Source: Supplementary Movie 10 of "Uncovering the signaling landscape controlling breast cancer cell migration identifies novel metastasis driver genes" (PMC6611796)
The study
The authors silence genes one at a time with siRNA in two highly motile human triple-negative breast cancer cell lines, Hs578T and MDA-MB-231, and measure cell migration, to ask which signalling genes influence it.

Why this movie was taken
It belongs to the live single-cell migration assay that follows up genes from a larger track-based screen. It shows MDA-MB-231 cells treated with a pool of four siRNAs against MXD1; mock-transfected cells are filmed separately as the control. The cells stably express GFP, shown here in greyscale, which marks the cells so they can be segmented and tracked. About 65 h after transfection they were reseeded on fibronectin-coated glass in full medium. Single panel, widefield fluorescence, 20x objective, 2 x 2 stitched fields. One frame every 12 min, 59 frames, so about 11.6 h; no clock or scale bar is printed. The file was matched by its number and the supplementary list; no label in the frames confirms it.

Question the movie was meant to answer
How do MDA-MB-231 cells move, and what shapes do they take, over about 12 h after siRNA against MXD1?

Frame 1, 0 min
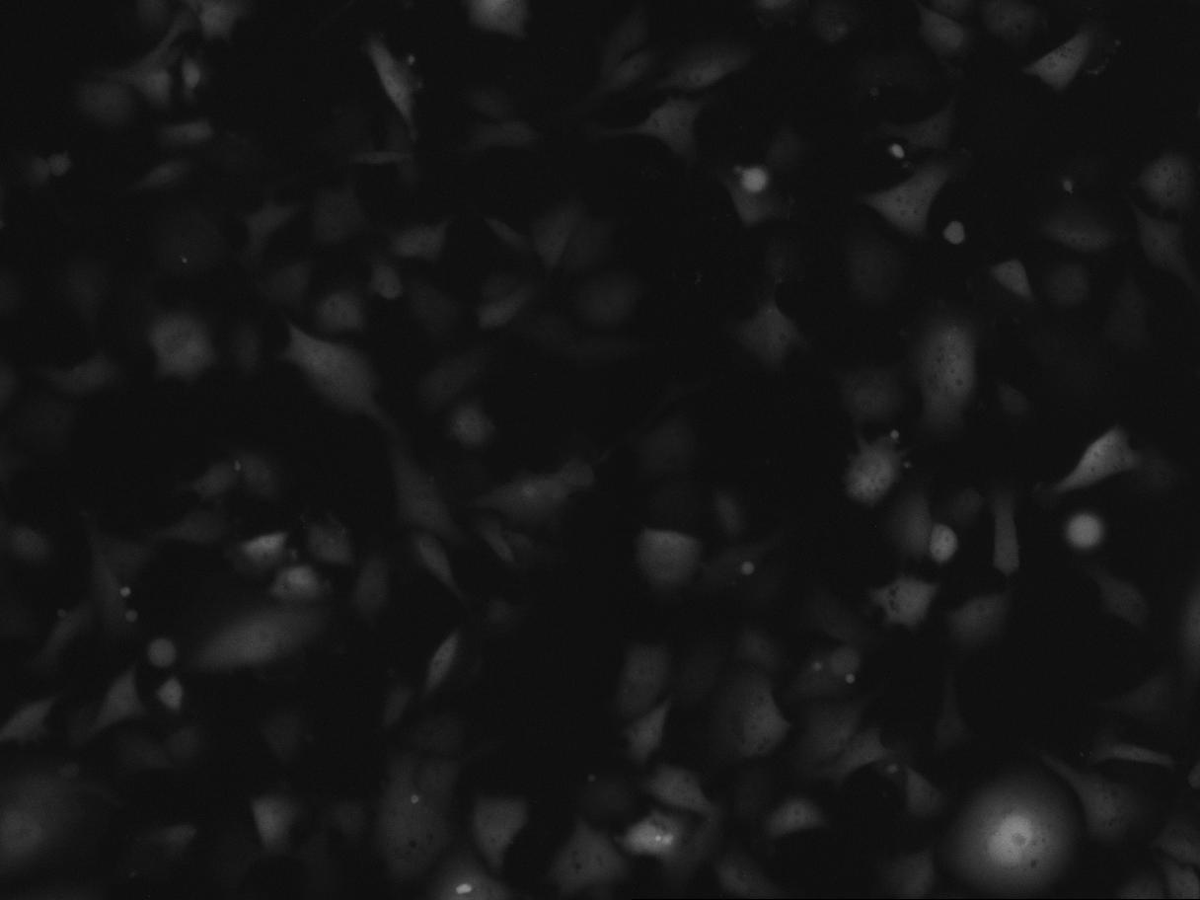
These are MDA-MB-231 cells, mesenchymal breast cancer cells that usually migrate singly. On fibronectin, integrins anchor them to the glass while actin polymerisation, driven largely by Rac and Arp2/3, pushes out a leading lamella; myosin II contraction then pulls in the rear. MXD1, the siRNA target, is a transcription factor that pairs with MAX, competes with MYC for E-box sites (PMC5342496) and recruits SIN3-HDAC repressor complexes (PMC8997856). Losing it should therefore act indirectly, through altered gene expression. The movie asks how that changes speed, persistence and shape, but knockdown is not visible here and the mock control is separate.

Most cells have already attached and spread, as broad polygons, triangles and spindles, several with a tapered end that could be a tail or a protrusion; one frame cannot give direction. A spiky cell in the close-up is probably retracting or still spreading. A few compact, round cells may be mitotic, loosely attached or dying, and the small bright bodies are probably cell fragments. Free GFP fills the cytoplasm, leaving dark spots that are probably vacuoles, and its level varies widely between cells, so brightness says little about migration. One bright cell has a nearly straight upper edge, probably stretched under tension between two adhesions.

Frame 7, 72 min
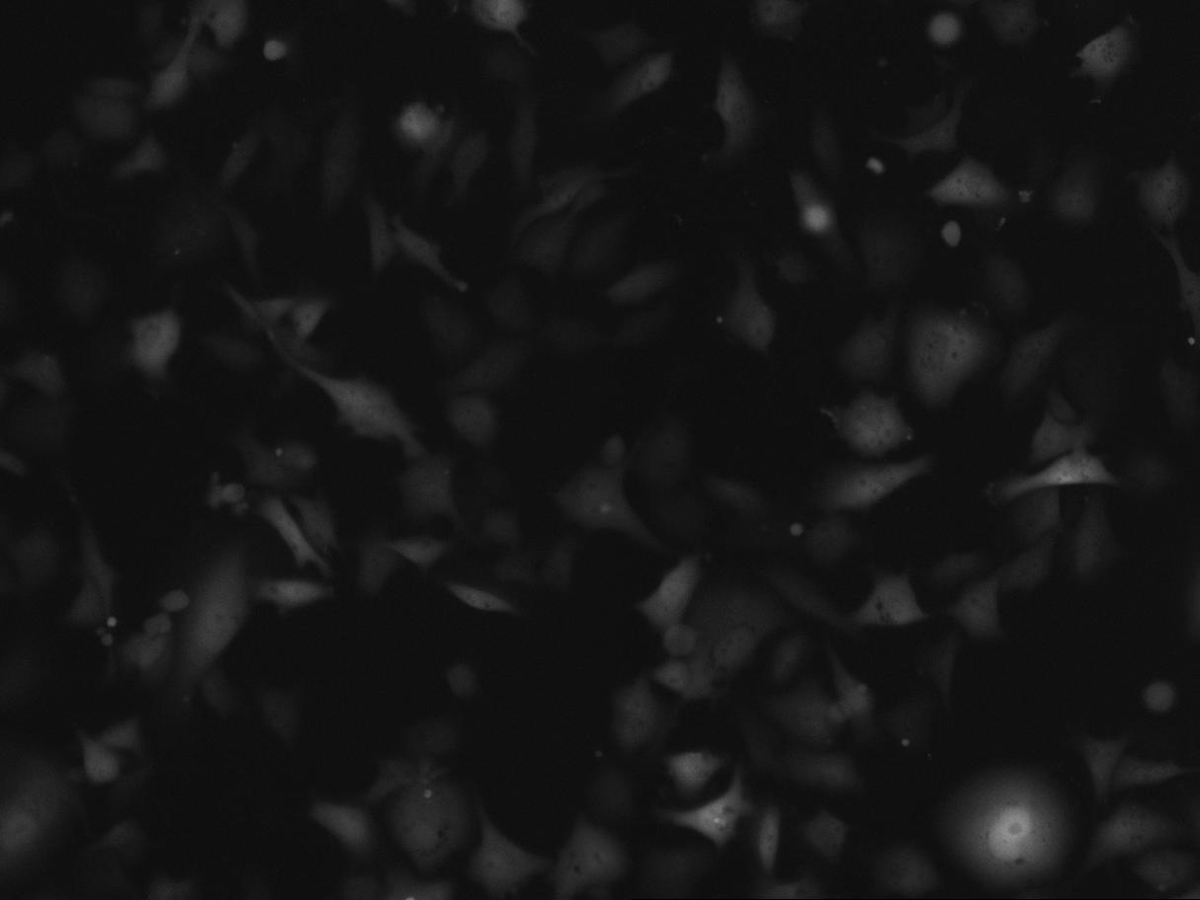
The cells are migrating individually, with no shared direction, by remaking protrusions and adhesions within tens of minutes. A large oblong cell swings its long axis nearly upright, the strongly vacuolated cell turns from a star into a broad triangle while staying almost in place, and another draws out into a crescent. A large spindle creeps away from a long, thin process, probably a tail whose adhesions release slowly. Shape change thus often exceeds displacement, though without the control this cannot be assigned to MXD1 loss.

One round cell was mitotic: it splits into two round daughters by 24 min, which flatten and dim as they re-adhere by about 48 min. Near the upper edge, a spindle rounds up between 60 and 72 min, perhaps entering mitosis or detaching. The spiky cell widens steadily, so it was spreading rather than retracting. The large, hazy bright cell barely moves and is probably thick or weakly attached.

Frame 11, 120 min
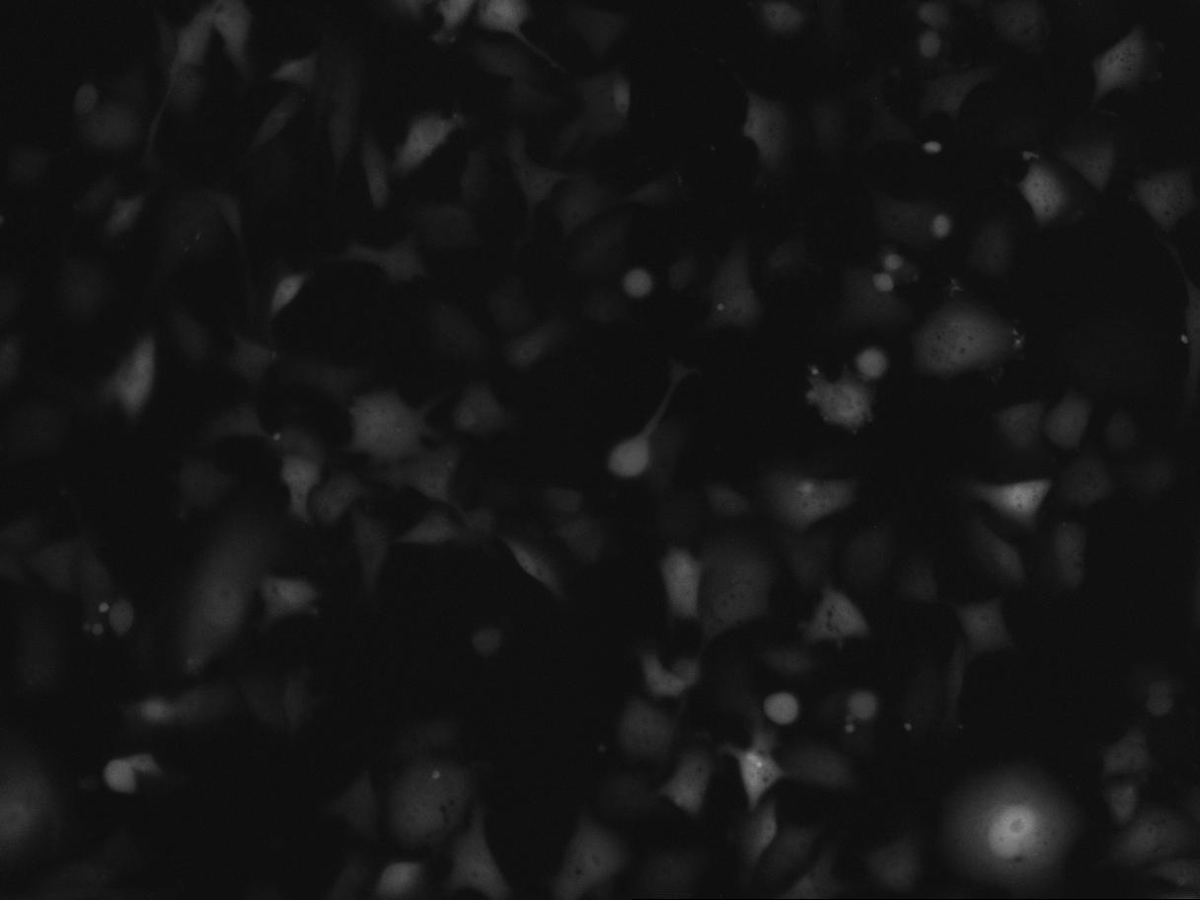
The culture is now cycling between adhesion and rounding. Three cells finish mitosis together: spheres near the upper edge, further down among small bright bodies, and near the right edge each become two round daughters by 108 min. The first two to round in this movie did so about 50 min earlier, but the third had been a sphere since the first frame, riding over spread neighbours. An elongated cell near the centre rounds up by 84 min and is still round and undivided at 120 min. Below it, in the dense cluster, one cell rounds between 84 and 96 min and a neighbour between 108 and 120 min. They are probably entering mitosis, when focal adhesions disassemble (PMC9106588) and cortical myosin tension and internal pressure make the cell spherical (PMC4148660); detachment remains possible until they divide. The spindle that rounded at 72 min re-spreads by 84 min undivided, so that was brief loss of adhesion.

The large spindle's long process thins to a broken thread by about 108 min as the body becomes a broad polygon, supporting slow tail release. A star-shaped central cell instead collapses within 12 min into a teardrop tethered by one thin process, suggesting contraction broke its other adhesions. The spiky cell narrows and widens again, its edge still knobbly, so it was not simply spreading as I said earlier.

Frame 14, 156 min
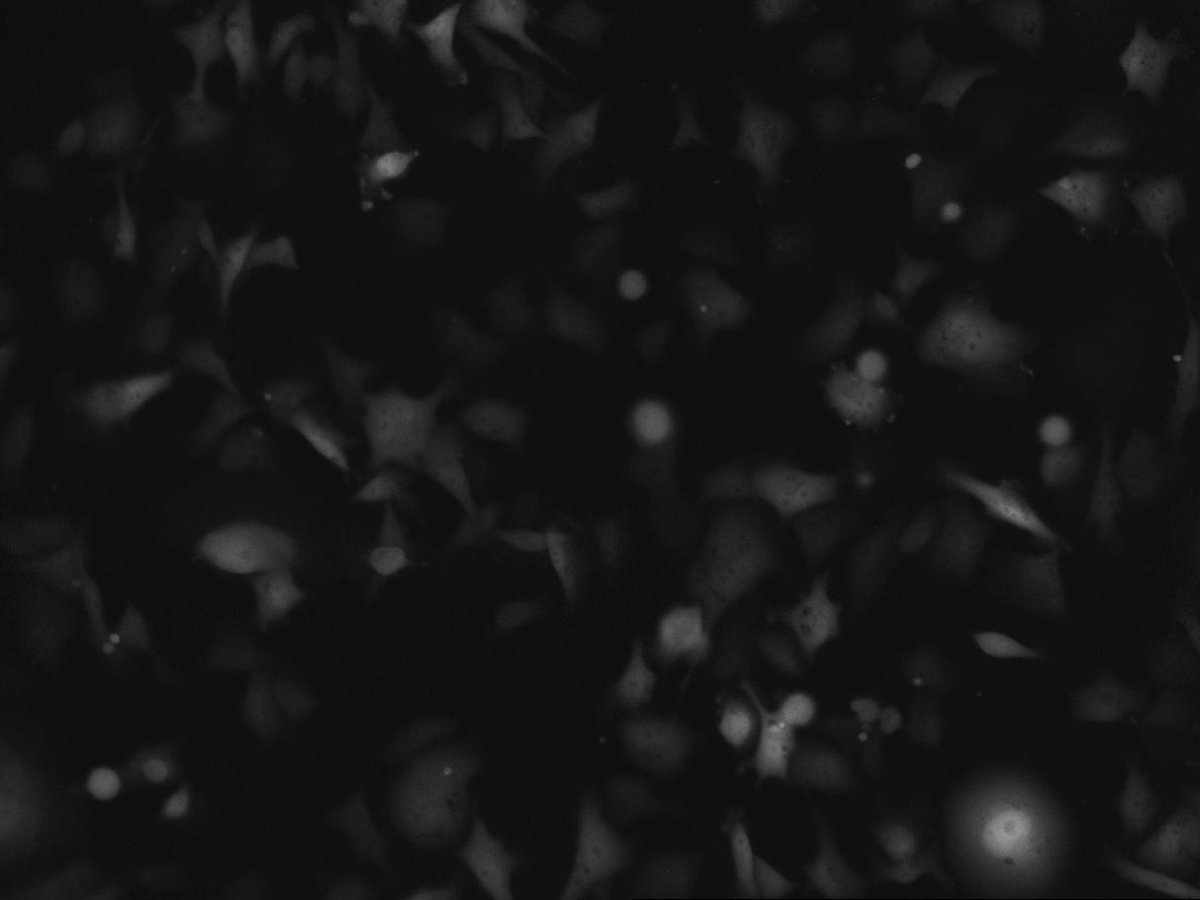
The culture keeps switching cells between migration and division. In the dense cluster, the dimmer of two round cells splits into two small round daughters between 144 and 156 min, confirming mitosis, while its brighter neighbour stays undivided. The central teardrop becomes a sphere by 132 min, so I now read its collapse as probable mitotic rounding with a retraction fibre, rather than contraction tearing its adhesions. A cell toward the right edge rounds by 144 min. The round cell nearer the centre has stayed undivided for about 72 min: a slow mitosis, an arrest or loss of attachment are all possible.

The migrating cells still reshape more than they travel. A bright triangular cell stretches into a long spindle, probably pulling against adhesions at both ends. Another star-shaped cell contracts between 144 and 156 min into a lens with one thin process. The large oblong cell swings round and becomes more compact. Near the top, a bright spindle shortens and gains small bodies beside it, perhaps blebs of a dying cell or torn-off retraction remnants.

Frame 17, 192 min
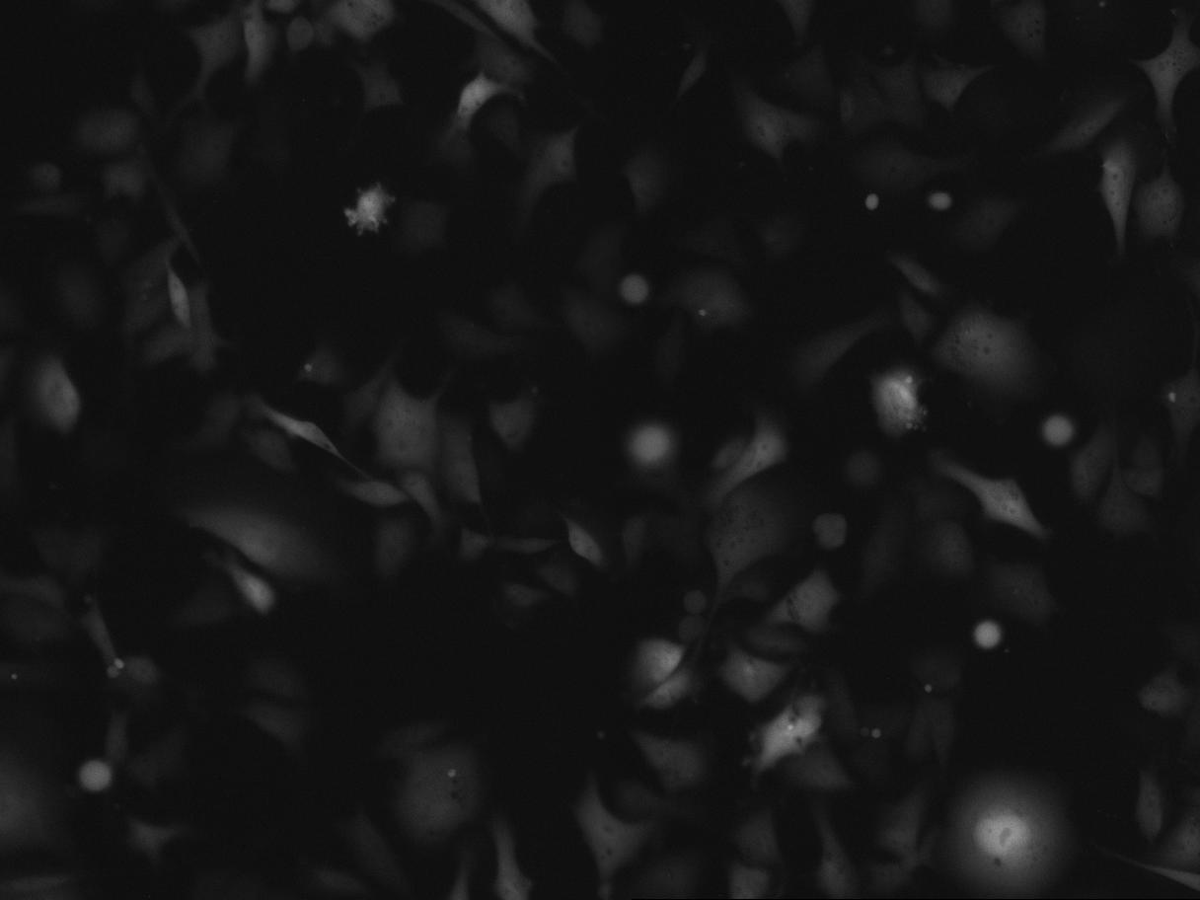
[192 min] Division and migration continue side by side. The lens-shaped cell with one process becomes a sphere by 168 min, repeating the central teardrop's sequence, so its contraction was probably also premitotic rounding. In the dense region, a dim cell that is round at 180 min is two small spheres by 192 min, so it has divided, and the daughters of the earlier division have flattened and dimmed as they re-adhere. A dim sphere just above shows a notch at 192 min, perhaps an early cleavage furrow. The two central spheres and the one toward the right edge remain undivided, the oldest for about 108 min, which makes delayed mitosis, arrest or detachment more likely.

The bright cell near the top is now covered in changing knobs, favouring actomyosin-driven blebbing and probably dying over torn-off remnants. The spiky cell compacts and stays knobbly; its round neighbour is no longer separately visible and may overlie it. The large oblong cell spreads again, so its compaction was reversible.

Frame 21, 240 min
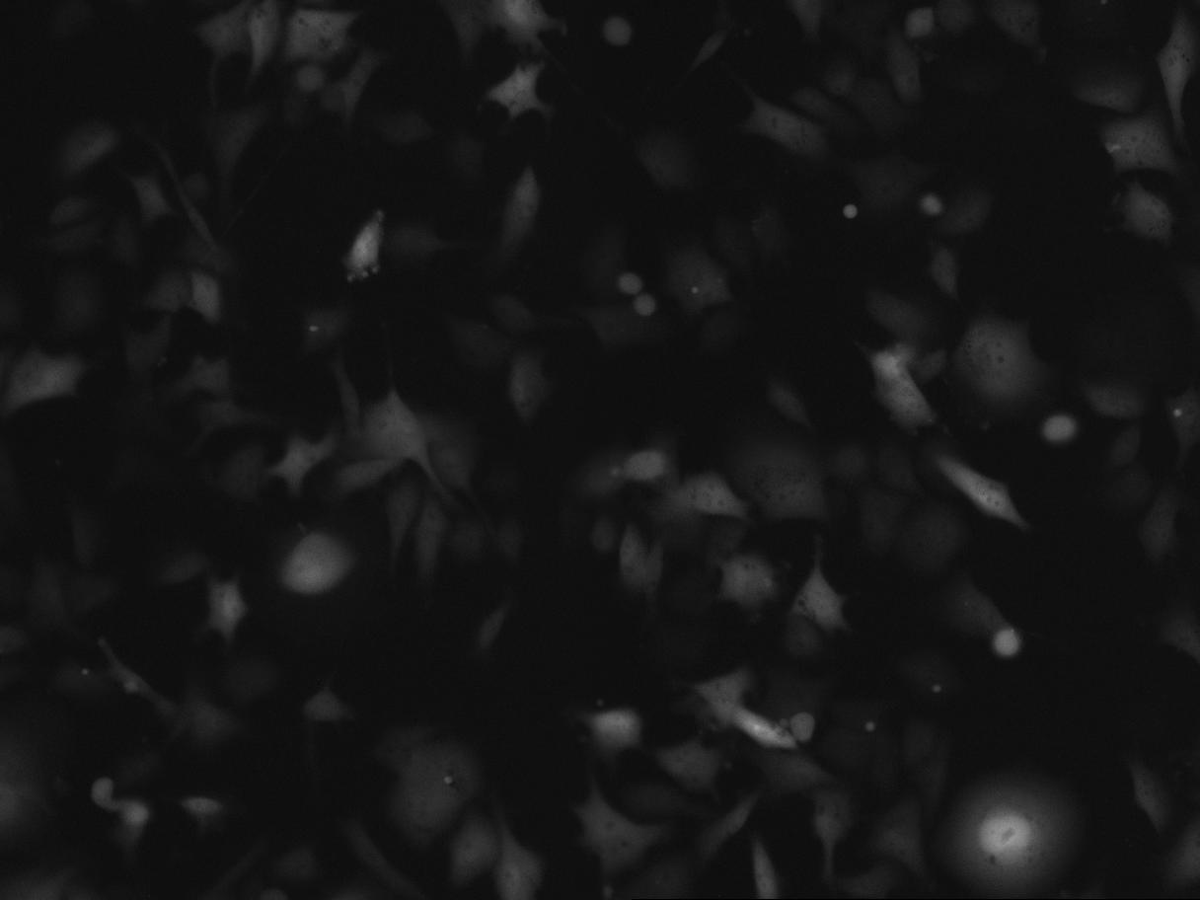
The slow mitoses are completing. One central sphere becomes two rounded daughters by 216 min, about 84 min after rounding, and the other by 228 min after about 144 min, so the cell that stayed round for more than two hours was delayed, not arrested or detached. Such delays could reflect slow chromosome attachment to the spindle, but the control is needed to link them to MXD1. The lower-left sphere also divides between 228 and 240 min, leaving two uneven bodies joined by a thin bridge. By 240 min one daughter of the first pair has flattened while its sister stays compact, so re-adhesion is not synchronised; the second pair is still round. A cell at the top margin rounds up at 240 min, perhaps entering mitosis; the right-edge sphere has only become oval.

The notched sphere is still single at 228 min, so the notch was not an advancing furrow; by 240 min it has gone without leaving visible daughters, and may have detached. The blebbing cell near the top elongates into a smoother spindle and the spiky cell also stretches, making death less likely than reversible, contractility-driven blebbing. The large vacuolated cell retracts its long process by 204 min and broadens, consistent with rapid tail release. The large oblong cell compacts into an oval, perhaps entering mitosis.

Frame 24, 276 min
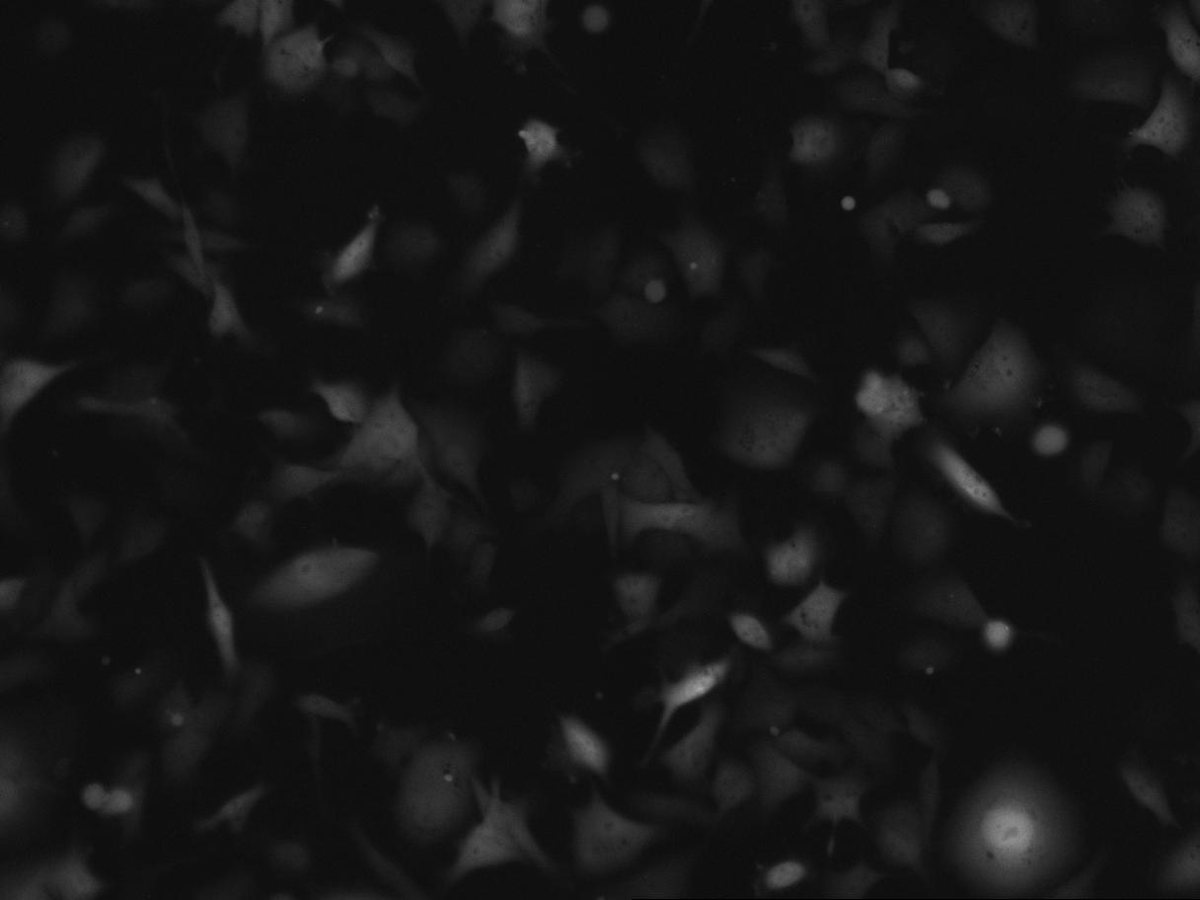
Contractility is dominating several shape changes here, and most look reversible. The large oblong cell re-extends into a long spindle by 264 min without dividing, so my suggestion that its compaction was mitotic entry was wrong. The spiky cell puts out large rounded lobes at 252 min, small blebs at 264 min, and smooths by 276 min. That turnover suits cortical pressure lifting membrane off actin, which then reassembles beneath it. The blebbing cell near the top also becomes a smoother spindle, further weakening the case for death.

In the dense region, one cell keeps its thin process until 264 min, then loses it within 12 min while its body barely moves, suggesting sudden adhesion release without net migration. Nearby, two overlapping cells apparently separate, leaving a tailed spindle and a small lens.

Daughters leave mitosis at different speeds. In the first central pair the compact sister flattens only by 276 min, about an hour after division; in the second, one daughter spreads by about 264 min while the other stays a small sphere. The lower-left daughters become irregular, then round up again, so their re-adhesion seems unstable. A spindle at the lower edge rounds by 264 min, perhaps entering mitosis; the right-edge sphere remains undivided.

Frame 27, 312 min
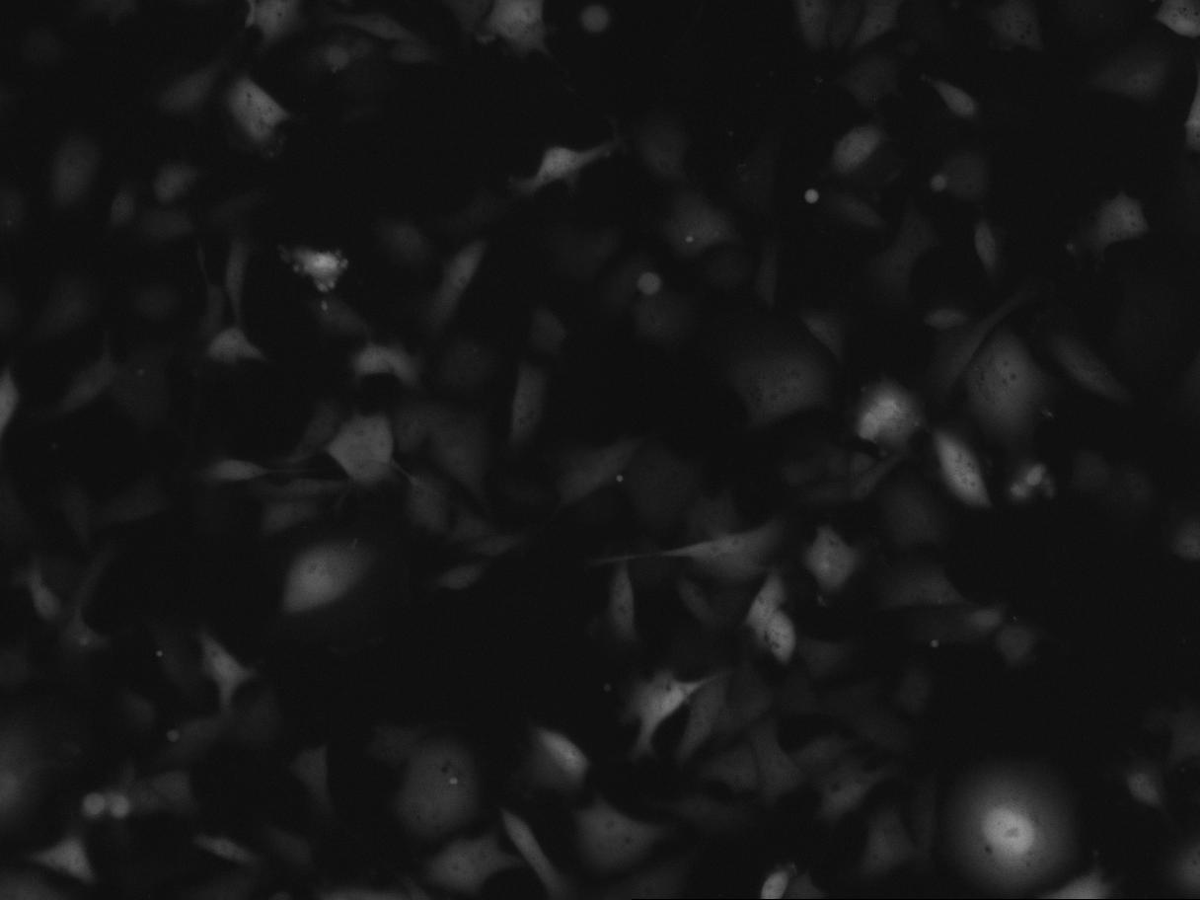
Cell division, migration and vigorous blebbing now run side by side. A sphere in the dense region splits into two round daughters by 288 min, about 120 min after it rounded; they flatten and dim by 312 min, so adhesion recovers within about 24 min. The sphere toward the right edge, round since about 144 min, instead breaks up into a cluster of small bodies between 300 and 312 min. After so long a mitosis this could be violent cortical blebbing during mitotic exit, or the start of death; its next shape will decide, and MXD1 loss cannot be blamed without the control.

A bright spindle, the earlier blebber near the top, contracts by 288 min and is knobbly with detached-looking fragments by 300 min. That revives death as a possibility, against my reversible-blebbing reading. The spiky cell also blebs again, so its smoothing was temporary.

Near the centre, a broad cell polarises: its wide front advances while its rear thins into a long tail, consistent with protrusion outpacing adhesion release. Beside it, a lens-shaped cell and a vacuolated star-shaped cell meet and become closely apposed.

